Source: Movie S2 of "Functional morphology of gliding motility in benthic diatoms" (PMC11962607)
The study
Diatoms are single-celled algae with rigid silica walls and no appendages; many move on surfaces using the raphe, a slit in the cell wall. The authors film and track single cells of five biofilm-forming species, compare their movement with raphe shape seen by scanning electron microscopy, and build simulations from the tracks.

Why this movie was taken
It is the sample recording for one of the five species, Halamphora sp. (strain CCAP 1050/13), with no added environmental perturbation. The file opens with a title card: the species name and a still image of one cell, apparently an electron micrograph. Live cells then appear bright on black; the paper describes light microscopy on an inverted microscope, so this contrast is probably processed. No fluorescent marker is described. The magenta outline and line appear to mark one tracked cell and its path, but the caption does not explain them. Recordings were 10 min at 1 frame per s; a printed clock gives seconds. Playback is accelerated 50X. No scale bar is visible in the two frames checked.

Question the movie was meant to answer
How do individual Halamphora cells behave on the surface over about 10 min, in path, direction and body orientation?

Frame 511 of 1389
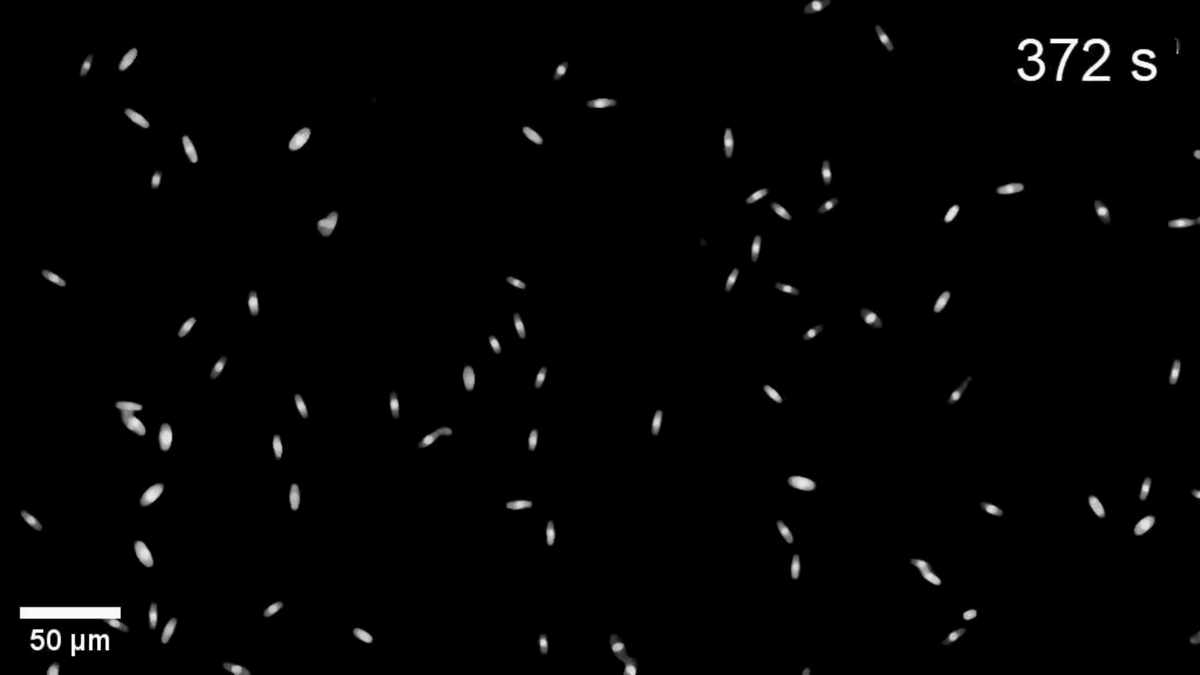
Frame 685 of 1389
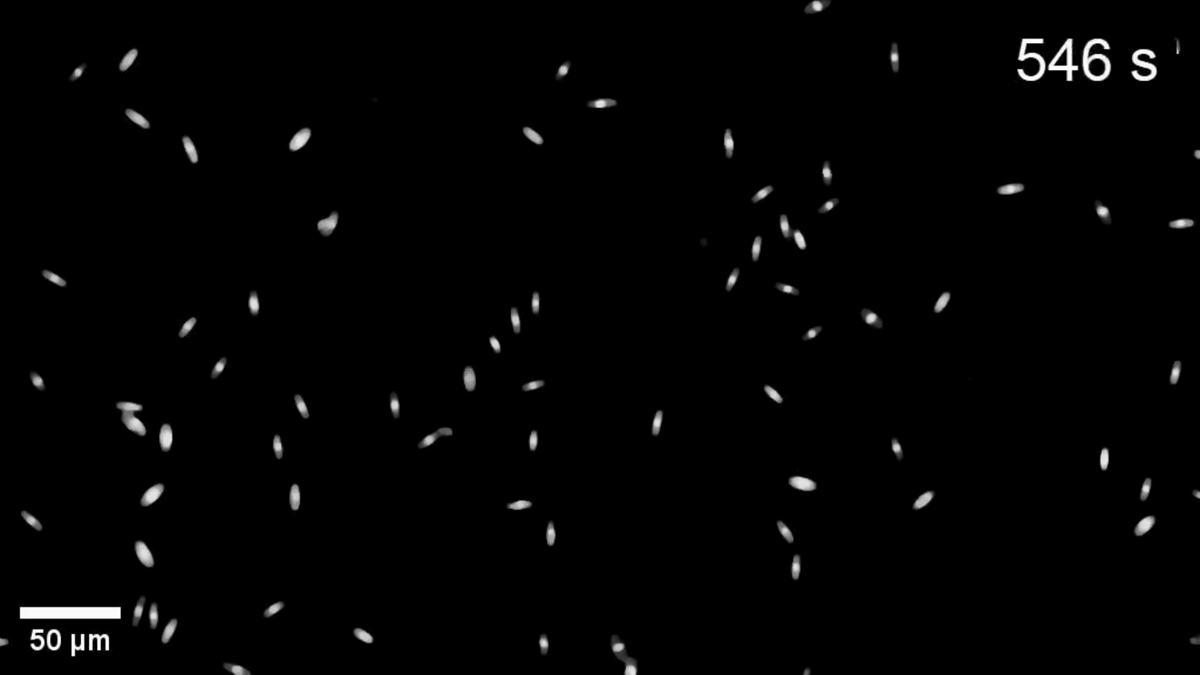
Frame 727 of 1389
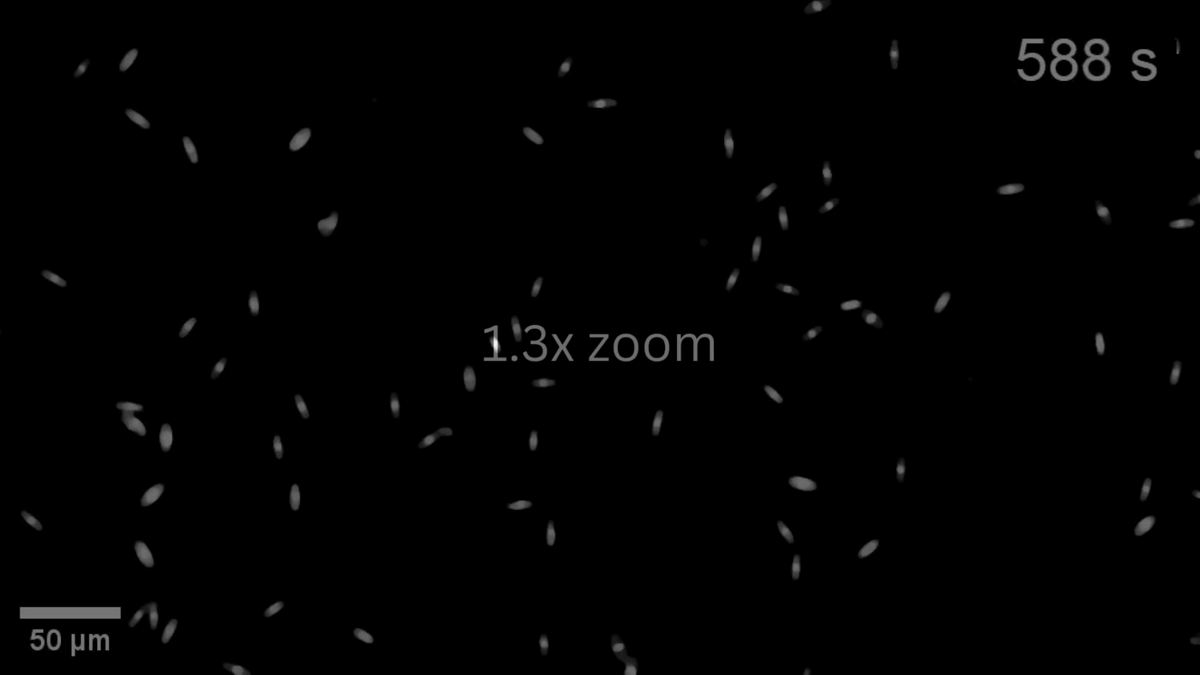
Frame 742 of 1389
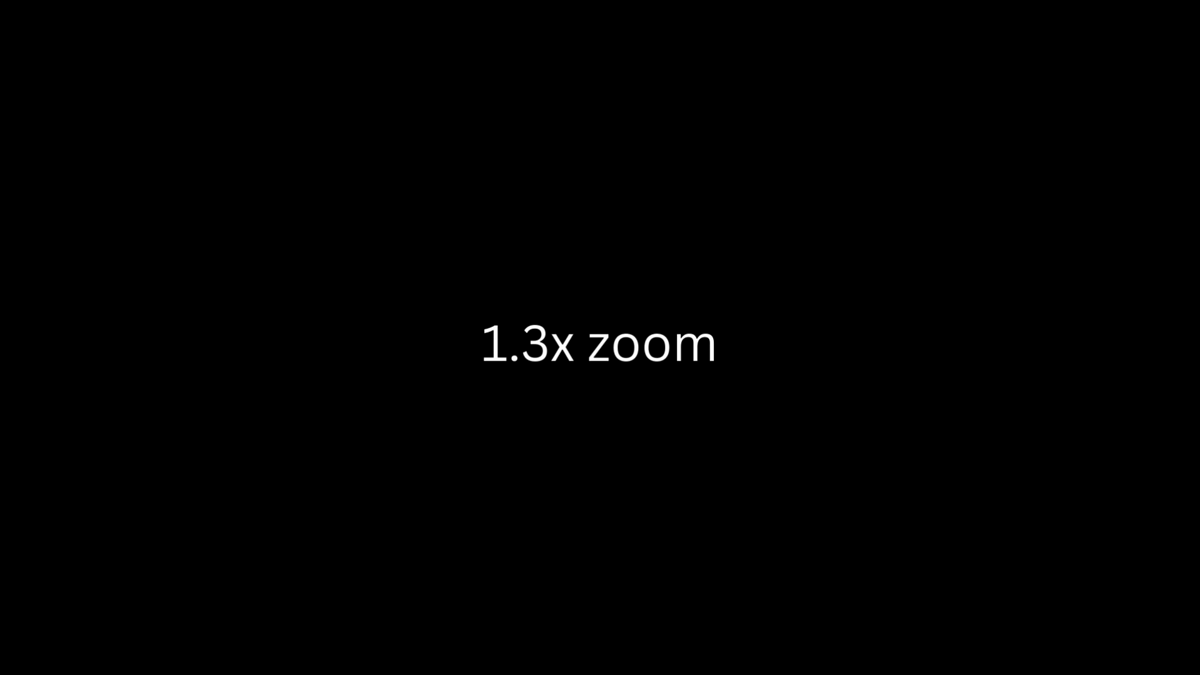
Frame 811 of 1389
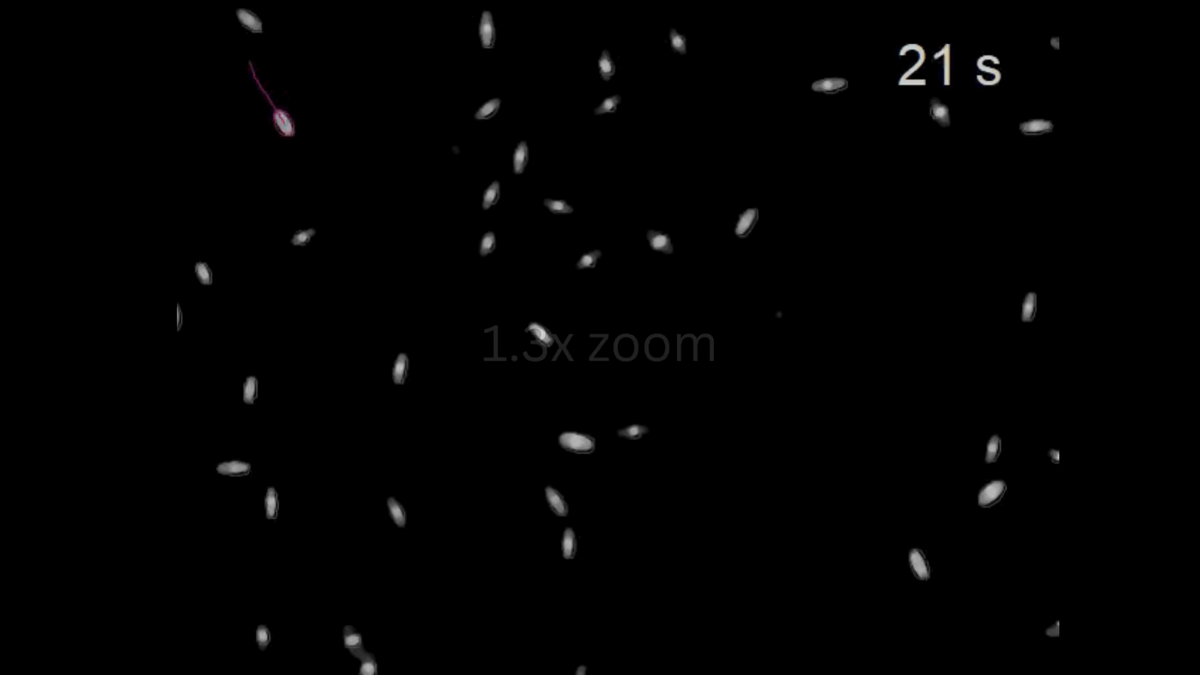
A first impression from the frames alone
Nearly stationary Halamphora cells turn slowly in place, and all turn clockwise. Seen by eye in the close-up panels: after about 297–336 s the uppermost of the three gathered cells hardly travels, yet its axis goes from leaning right, through horizontal, to vertical and beyond, roughly 150° clockwise by 588 s. The lowest turns from steep to horizontal (about 65° clockwise) within about a body length or two. The middle one steepens slightly in the same sense. A cell in the dense upper group goes from near-horizontal to near-vertical over several minutes, again clockwise. The notes treat clockwise swings as a feature of reversals. These cells suggest a wider rule: whenever net forward traction is near zero, a weak clockwise torque shows, and a reversal is one such low-speed moment. That torque is inference. Possible sources are one gripping raphe end, opposed pulls in offset branches, or chirality in the motor system. Small unresolved back-and-forth steps could also add up to the rotation.

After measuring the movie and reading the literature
Some Halamphora turn clockwise whichever way they glide
In one film, all 7 Halamphora diatoms that turned clearly both before and after a reversal (14 of 14 reversals) kept turning clockwise, so backing up did not unwind the turn; the cells were shuttling slowly rather than standing still, and at least one other slow cell turned counterclockwise.

Three tests that a general claim needs could not be run: a second Halamphora recording, imaging of where the cell grips, and a check that the image is not mirrored. What follows concerns one film.

Halamphora is a crescent-shaped diatom that glides along its long axis. The first reader saw slow cells turn clockwise in place and proposed a weak clockwise torque whenever traction is near zero.

The named turns exist: the top gathered cell swings 151° clockwise, the lowest about 60°, the middle one 18°. Resting cells do not rotate, so it is not the stage. But "in place" is wrong: over the recording the top cell covers 148 µm and ends 22 µm away, shuttling along its axis. Two other cells do the same, turning 193° and over 300°. "All clockwise" is also wrong: one slow cell in the dense group, often touching a neighbour, turns some 40-60° counterclockwise.

The proposed cause is mostly not supported. In the two cells with data, turning is weakest at the lowest speeds, though one still turns a little there. It is curved gliding rather than a standing torque. That clockwise turning extends beyond the instant of reversal does hold.

The useful result concerns reversals. A cell following a fixed curve in its wall would unwind its turn on backing up. In Nitzschia 6 of 6 pairs of runs unwound, and in Pleurosigma 111 of 115. In Halamphora none of 14 did: both runs were clockwise, in 7 of 7 cells, though three cells give 10 of the pairs. A looser cut gives 19 clockwise pairs against 2 that unwound. Of 13 slow tracks 12 turned net clockwise; of 15 fast ones only 5. Against this, the bias is weak in simple per-cell averages at low speed (15 of 21 cells, mean near zero), only 4 of 7 tracks in the slowest quarter were clockwise, and some very slow reversals show almost no turn. All cuts were chosen after seeing the data.

The paper mentions reorientation after reversals, and Figure 3E plots one Halamphora turning one way through three reversals, without comment. Its model counts both signs of rotation equally, which would hide a bias. The nearest paper I opened, on Craspedostauros, finds curvature mostly conserved on reversal and calls the opposite rare. New here are the kept sense and its shared handedness; older diatom papers were not reachable.

Untested inference: the leading or trailing raphe end steers, and the diagonal partner takes over on reversal. Next: replicate dishes, 1 s data, and interference reflection imaging of slow rotators.

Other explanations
1. Clockwise torque at zero traction (the reader's rule): mostly against; turning falls at the lowest speeds in two cells and continues in long directed runs. For: the gathered top cell still turns -0.21±0.08 °/s below 0.05 µm/s. About 0.08.
2. Body-fixed curved gliding with unresolved steps: would give opposite senses on reversal, as in Nitzschia (0/6 same) and Pleurosigma (4/115 same); Halamphora 14/14 same. About 0.03.
3. Turning only near reversals: partly true, as many windows around reversals are strongly CW, and 3 s sampling can hide short back-steps; but rotation persists in runs of around 100 s. About 0.2.
4. Each cell has its own handedness and CW dominance is chance: 7/7 cells p=0.016, slow tracks with the counterexample 10/11 p about 0.012, both before allowing for post hoc cuts. About 0.12.
5. Stage or display rotation, flow: resting cells do not rotate. Under 0.02.
6. Neighbour contact: may explain the dense-group pair; the top-edge and right cells turn mostly alone. About 0.05.
7. Steering towards light or a chemical: continuous turning by more than 180° is not alignment. About 0.03.

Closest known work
PMC13056149 (Craspedostauros australis, PNAS 2026; opened, passages): nearest. Same: tight curvature goes with low speed and partial contact; contact switches accompany reversals. Differs: on reversal the orientation of curvature is mostly conserved, like a fixed steering wheel; turning that stays counterclockwise through a reversal (Movie S9) is called rare. Left as new: in Halamphora the turn sense was kept in 14/14 pairs (7 cells) and always clockwise; no population handedness in the passages read.
PMC11962607 (source, opened): plots one example, Fig. 3E, without remark.
PMC12956854 (filamentous cyanobacterium, right-turning gliding; not opened, abstract opening only): one-handed turning on surfaces, other organism and motor.
PMC11420354 (C. australis myosins; not opened, abstract opening only): motors and reversals, no turning sense seen.
From memory, untested: older light-microscope work calls Amphora paths characteristically curved; not reachable in the open search.

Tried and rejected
The first tracker allowed identity swaps at contacts (a spurious +164° track in the dense group); re-tracked with cuts at merged frames and at angle or area jumps. The cuts also drop the CCW dense-group cell from the counts, so it is reported separately. Stage rotation: rejected with resting cells. Zero-speed torque: mostly rejected. Body-fixed curvature: rejected for the 14 pairs, with Nitzschia and Pleurosigma showing that the method finds the opposite case. Seminavis has no CW excess (26 CW against 24 CCW tracks >20°). Zoomed half not used as a replicate. Not run: threshold scan of speed cuts beyond 0.5, 0.6 and 0.8 µm/s, and tests allowing for unequal pairs per cell beyond the cell-level sign test.

